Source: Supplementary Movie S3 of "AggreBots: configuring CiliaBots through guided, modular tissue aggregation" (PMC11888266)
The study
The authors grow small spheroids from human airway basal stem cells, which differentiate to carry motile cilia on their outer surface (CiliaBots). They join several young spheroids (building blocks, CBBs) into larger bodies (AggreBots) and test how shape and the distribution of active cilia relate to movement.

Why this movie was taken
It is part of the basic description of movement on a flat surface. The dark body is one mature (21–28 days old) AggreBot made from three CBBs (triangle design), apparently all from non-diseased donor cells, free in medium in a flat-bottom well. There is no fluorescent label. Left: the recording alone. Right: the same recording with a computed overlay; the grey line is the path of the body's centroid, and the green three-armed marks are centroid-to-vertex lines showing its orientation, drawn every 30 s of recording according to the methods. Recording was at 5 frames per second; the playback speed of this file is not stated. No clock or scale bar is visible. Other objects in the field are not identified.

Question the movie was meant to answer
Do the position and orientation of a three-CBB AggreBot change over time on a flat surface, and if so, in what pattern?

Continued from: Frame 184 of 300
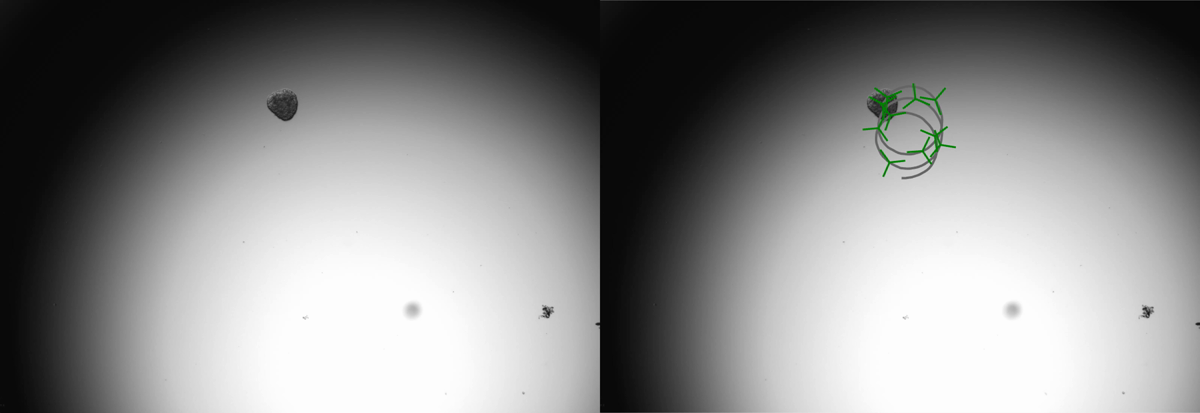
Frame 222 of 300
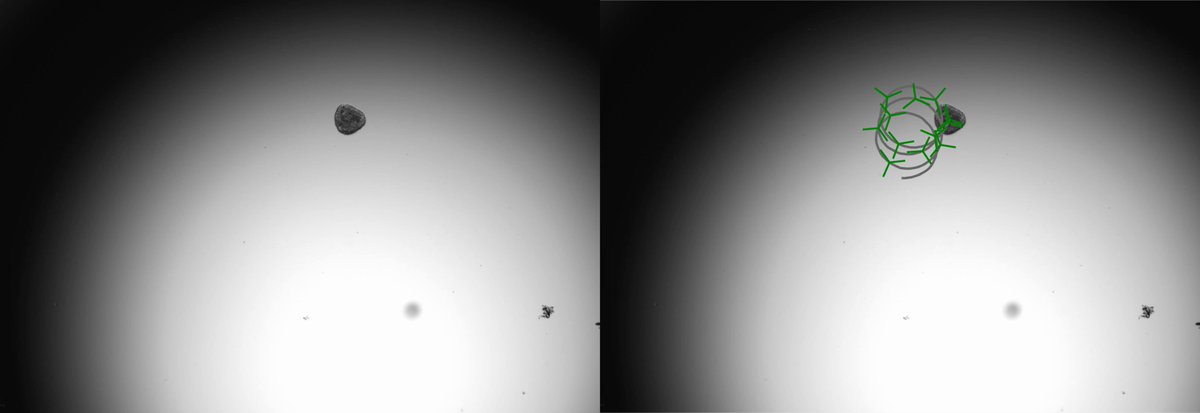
The AggreBot swims through the near half of its third loop with its ciliary drive still sustained. It covers about 3.5 body diameters while its corners and course each turn roughly 190° counterclockwise, without a stall or tumble. A new orientation mark about 100° beyond its predecessor fits the same period. Cilia on the fused tissue therefore probably still leave a nearly constant net force and torque.

The loop shifts less regularly than before. The body again passes inside the previous near-side path, but seemingly by only about 0.2 diameters, and then emerges outside all older loops on the opposite flank. That weakens my picture of a uniform drift in one direction: the bias may have changed direction or strength, or a small rise in thrust relative to torque may have widened the loop.

The body is about a fifth faster as it leaves the near side than on its way down the first flank, and the earlier laps showed a similar rhythm. A speed tied to course rather than to time is what a bias fixed in the well predicts. The fastest stretch begins while the body still swims across the earlier shift, however, so one steady push along that shift does not account for all of it.

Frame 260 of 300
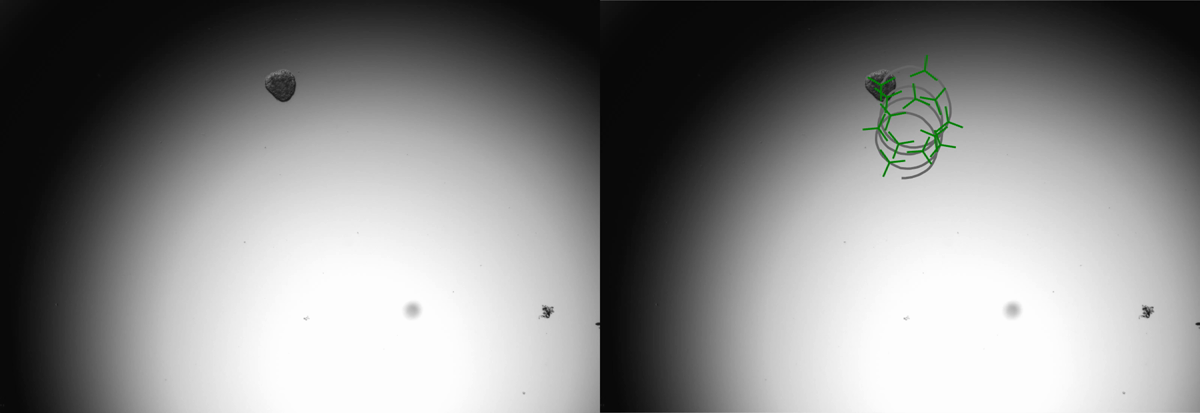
The AggreBot swims the far half of a fourth loop, with its ciliated epithelium still supplying sustained thrust and torque. It covers about 3.5 body diameters, the same distance as in the previous interval of equal length, while its corners turn roughly 175° counterclockwise without a stall or tumble.

The body runs outside all older loops again, now by about 0.6 diameters instead of 0.4. My doubt about a persistent shift was therefore partly misplaced: its general direction continues, although its size varies. Swimming is about 10% faster while heading along that shift than after turning across and against it, which again favours a bias fixed in the well, though the difference is small.

This loop also looks broader, and turning per frame is perhaps 5–10% lower than before. Slightly weaker net ciliary torque could produce both, as could changing drag near the floor. The newest orientation mark, about 95–100° beyond its predecessor, shows that any slowing is slight.

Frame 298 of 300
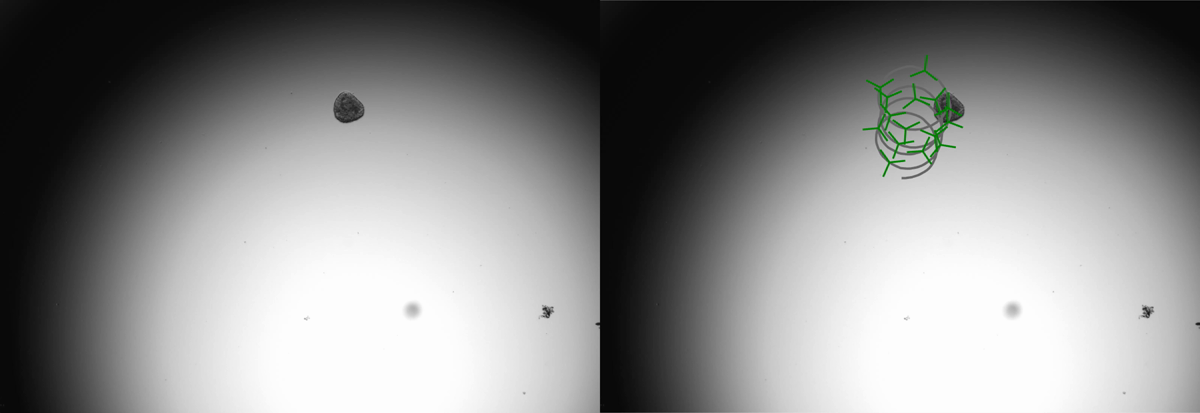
The AggreBot completes its fourth turn with its motor still running: it swims another 3.5 body diameters or so while its corners rotate roughly 170–180° counterclockwise, without a stall or tumble. Sustained ciliary thrust and torque, fixed in the tissue, remain the likeliest explanation.

The fourth turn takes nearly 120 s where each earlier one took about 105 s, although forward speed hardly changes. With drift allowed for, its radius is about 10–15% larger, which is what slower turning at the same speed must give. This supports my suggestion that net torque has weakened slightly, or that rotational drag near the floor has risen. The circle has moved as well: its near-side pass lies about 0.6 diameters inside the last one, matching the shift on the far arc. The body also swims some 10–15% slower against the shift than along it, supporting a bias fixed in the well.

A tiny speck just behind the body follows it for over half a diameter, then slows and stops as it leaves. That fits entrainment by flow close to the moving, ciliated surface, or release from a loose attachment. Its later stillness offers no support for steady flow there, unless it has stuck.

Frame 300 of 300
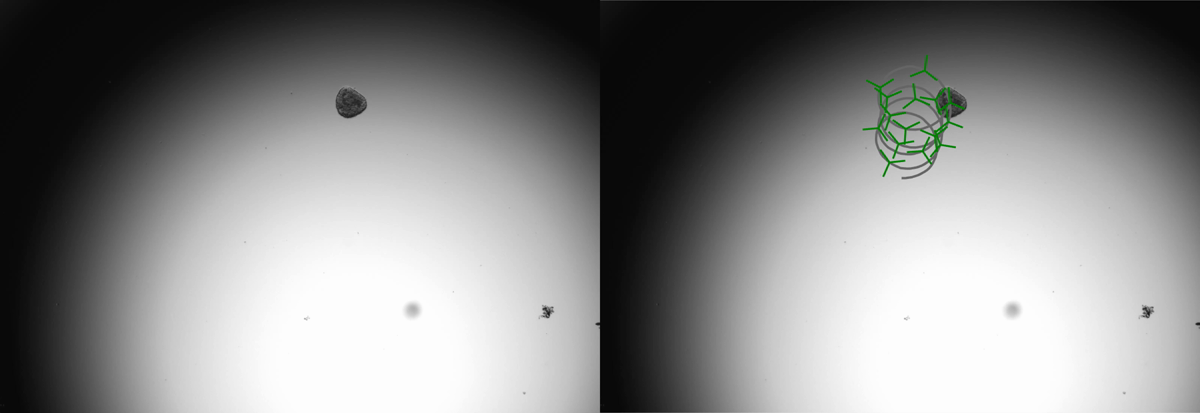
The AggreBot is still swimming when the recording ends, and over this very short interval its drive does not visibly change. It advances almost 0.2 body diameters while its corners turn roughly 9–10° counterclockwise, the same pace per frame as before.

The movie thus answers its question for this one body: position and orientation change together, as a little over four turns on loops at least two diameters across, whose centre shifts by around half a diameter per turn. The last turn is slower and wider than the rest. The simplest reading is that the cilia on the fused tissue hold a nearly steady imbalance of thrust and torque for minutes, with turning weakening slightly at the end, while a weaker bias fixed in the well displaces the loops.

The movie does not show what makes the imbalance. Uneven ciliary coverage or beat direction over the three blocks is probable, but the cilia are unresolved here. Mapping them, or stopping their beat, would test this. Tilt, floor drag and slow flow also remain unseparated as causes of the drift.

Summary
An AggreBot is a fused airway tissue whose outward-facing motile cilia push on the medium. Viscosity dominates, so its motion reports the summed forces of the moment. Here they probably leave a nearly steady net thrust and in-plane torque, because the body swims and turns counterclockwise together while keeping its three-cornered outline. Cilia are unresolved, so this motor is inferred. Orientation marks are added every 20 frames; if they are 30 s apart, the movie spans about 7.5 min.

The body completed half a turn by frame 36 (about 50 s), one by frame 68 (about 100 s), two by frame 138 (about 3.5 min), three near frame 208 and four near frame 287 (about 7 min). The first three turns took about 105 s each, on loops about two body diameters across. The fourth took nearly 120 s at almost unchanged speed, on a loop 10–15% wider. There were no stalls, tumbling or visible deformation. The loop centre moved about half a diameter per turn in one general direction. Thrust therefore appears fixed in the tissue, while a weaker bias, probably fixed in the well, displaces the circle.

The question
Yes. Position and orientation both change, as repeated counterclockwise circling with a progressively shifting centre. Frames 1 and 36 show the first half circle, with corners and course turning equally. Frame 88 shows the second loop leaving the first. Frames 184 and 298 show displaced loops, the last one wider.

The movie answers this clearly for this one body over about four turns. It does not show how shape and ciliary distribution produce the pattern: there is no ciliary map, no beat-blocked control and no scale for absolute speed. In the study's other recordings, a second three-block body (Movie S12) also circles counterclockwise, on larger loops, while a two-block (S2) and a four-block body (S4) circle clockwise. A single spheroid from a donor with primary ciliary dyskinesia (S6) does not move, which supports cilia as the motor. In other work, human airway organoids carrying some of the mutations that cause this disease have immotile cilia (PMC8647008), and cilia-driven human airway spheroids often circle persistently (PMC10811512).

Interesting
Thrust and torque stay in nearly constant proportion for three turns, then turning slows by about a tenth. The constancy could mean that ciliary beat directions are set stably during differentiation and fusion; the late change could be weaker net torque or more drag. I am confident of both observations, but not of the causes. Mapping cilia and beat direction during longer recordings, then comparing handedness across many bodies, would test them.

The loops keep shifting, and in every lap swimming is about 13–20% faster in one quarter of the circle than in the opposite one. The fastest course lies some 30–45° from the shift, so a single steady push is not a complete account. Floating specks drifted largely against the shift and slowed while it continued, so that current is an unlikely cause. Loops in three of the study's other movies, including both clockwise ones, shift broadly the same way in the camera field, while those in Movie S14 shift differently. This favours a cause in the setup over one in the tissue, such as tilt, floor drag or near-floor flow; confidence is moderate. Rotating the well while tracking beads would test it.

Two stationary specks vanished where the body swam over them, and near frame 260 another followed it briefly before stopping. Cilia may sweep up and release loosely held particles, but contact under the body is hidden and confidence is low. Bead tracking with beating and arrested cilia would test this.

